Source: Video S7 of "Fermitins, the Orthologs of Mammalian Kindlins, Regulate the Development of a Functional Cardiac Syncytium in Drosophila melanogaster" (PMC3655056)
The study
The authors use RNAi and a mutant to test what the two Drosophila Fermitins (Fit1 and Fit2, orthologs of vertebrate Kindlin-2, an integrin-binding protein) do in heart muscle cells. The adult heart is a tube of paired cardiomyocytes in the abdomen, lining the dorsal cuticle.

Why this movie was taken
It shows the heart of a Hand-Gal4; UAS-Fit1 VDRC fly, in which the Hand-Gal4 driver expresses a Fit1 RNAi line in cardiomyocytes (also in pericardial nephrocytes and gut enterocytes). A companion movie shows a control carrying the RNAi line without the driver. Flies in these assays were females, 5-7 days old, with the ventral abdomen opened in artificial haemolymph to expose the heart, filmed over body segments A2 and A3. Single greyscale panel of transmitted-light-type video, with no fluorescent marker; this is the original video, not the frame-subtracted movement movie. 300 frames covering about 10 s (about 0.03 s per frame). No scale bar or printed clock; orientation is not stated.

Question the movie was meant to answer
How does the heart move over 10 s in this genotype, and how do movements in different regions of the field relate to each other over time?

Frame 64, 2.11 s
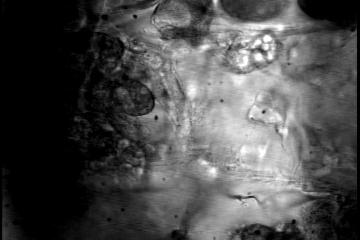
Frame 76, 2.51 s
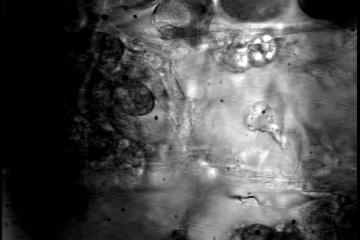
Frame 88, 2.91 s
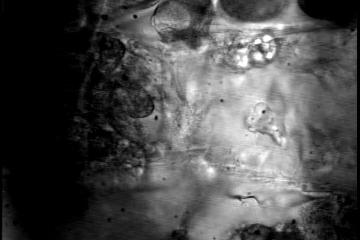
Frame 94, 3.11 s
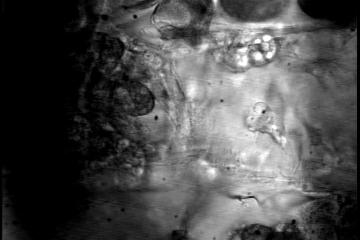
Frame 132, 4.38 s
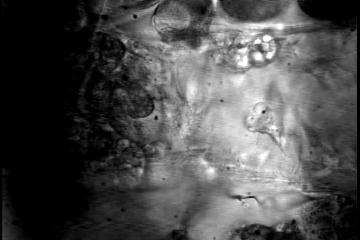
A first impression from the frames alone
Two contractile regions in one field each shorten while the other rests. At 2.11 and 5.12 s the teardrop-shaped cell is flattened and drawn toward the vacuole-filled cell while the band keeps its straight relaxed strands. At 4.38 and 5.69 s the band is bent and granular while the teardrop-shaped cell is at rest. Failure in both directions argues against a simple fixed conduction delay. Cardiomyocytes in a healthy fly heart are normally coupled, so if both regions are heart wall, excitation is failing to cross between neighbouring segments. The frames do not show that both are heart, and a non-cardiac muscle remains possible.

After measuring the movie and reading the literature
Patches of an uncoupled fly heart beat separately
In one fly heart lacking proteins that help muscle cells join up, at least three patches of the filmed field twitch on their own schedules, which is the loss of synchrony the source paper itself reports and measures.

Two things cannot be tested in this movie: whether every moving patch is heart muscle, and whether electrical excitation is what fails to pass. It has no marker and no voltage or calcium signal.

The movements themselves are clear. The fly heart is normally one coupled tube. Here the left-hand band twitches strongly eight times in ten seconds and the teardrop-shaped and vacuole-filled cells converge three times. Seven of eight band twitches occur without a teardrop twitch, and two of three teardrop twitches without a band twitch. Drift and repeated frames are excluded.

The first reader's two regions are really at least three. The right edge twitches six times, five of them without the band. Eleven of all 17 strong events are solo (nine with a wider window), and three domains appear at every clustering cut-off tried. Some details run against the reader: the band has a small movement near frame 153, band and teardrop start almost together at frames 237-238, and the teardrop is weakly pulled by the right edge.

Both controls opened move as one domain. Among the two other silenced hearts, one (Fit1 mutant with Fit2 silencing) splits in two, but the other, of this very genotype, beats as one. The behaviour is therefore not constant even within the genotype, in line with the paper's wide error of 0.34 +/- 0.11. A phase test finds near-perfect left-right locking in all three coupled movies and no significant locking in the two split ones.

The likeliest explanation is cardiomyocytes that never formed a proper syncytium and beat from their own pacemaking. The paper's stains of separated cells, disturbed integrin and wide gaps support it. The cause in this individual heart is inferred. One strand may be another muscle, and dissection damage cannot be excluded. Excitation failing between segments is more than movement can show.

This is the source paper's own result, with this video given as an example and synchrony measured in two quarter-frames. The same measure on its movement movie, which is this recording, gives R2 0.040 against the published scatter plot's 0.0372. Talin loss in the larval heart has a similar effect.

What remains is descriptive: three domains with separate counts in one heart. A hint that all six right-edge twitches follow an event elsewhere within 0.15 s (adjusted p 0.02) depends on pooling chosen afterwards; the separate tests give 0.05 to 0.26, and that coincidence test is weak even in locked hearts. I treat it as a lead only.

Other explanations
1. At least one patch is non-cardiac muscle (ventral longitudinal, alary, body-wall): about 30%, can be true alongside the best explanation. Deciding test (muscle label) cannot be run. For: strand D pulls sideways; early region E moves only in the first 40 frames. Against as the whole story: S15 shows 2 domains in what looks like cross-striated tube, and 2 of 2 controls in the same preparation are single-domain.
2. Residual, intermittent coupling: about 10%. For: 6 of 6 C twitches follow an A or D event within 4.5 frames (window-adjusted p 0.02). Against: sources were pooled after looking; A->C alone p 0.26, all A->C 0.11, D->C 0.05; A,D->B 0.73; no significant phase locking in S15. Limit: the circular-shift coincidence test is weak; for the plainly locked controls it gives only p 0.05-0.06 because they are periodic, so a null there counts for little. The phase test is the validated one.
3. Mechanical dragging: explains small teardrop movements and probably the D-A link (symmetric p 0.003), not the large movements.
4. Drift, focus or splicing: under 2%.
5. Dissection damage: about 10%; not testable in one fly. The paper's n=7 per group argues against it in general.

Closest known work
Nearest: PMC3655056 (opened; source paper), same recording, same conclusion. Left as new: only the descriptive detail of 3 domains with separate counts (8, 3 and 6 twitches in 10 s) in one heart.
Next: PMC4482443 (opened, passages): first-instar Talin depletion makes the larval fly heart 'appear to fibrillate from asynchronous contraction of myocytes'. Same adhesion pathway and outcome; different gene, stage and OCT readout.
PMC4032615 (opened; my search terms found nothing in the text; abstract read): ILK/beta1-integrin and age arrhythmia, a different phenomenon.
PMC5459509 (opened, passages): hERG/KCNQ fibrillatory contractions matching action-potential bursts; ion-channel arrhythmia, not regional uncoupling.

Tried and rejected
Duplicate frames and drift: none. Strict two-region alternation: rejected, third domain and one A/B coincidence. Fixed A-to-B delay: no support (directed p=1.0, a check, from only 3 B events). A->C coupling alone: not significant. Phase locking in S15: not significant, with the method now validated on 3 coupled movies. Coincidence test: low power in periodic hearts (p 0.05-0.06 in the two controls, 0.017 in S3), so its nulls are weak. NMF component 4 mixes areas that clustering separates. The participation-ratio measure in a check did not separate genotypes (S9 control 4.3 vs S7 3.4) and was dropped in favour of motion-based clustering. Ten literature searches (35 among them) found nothing closer than Talin.

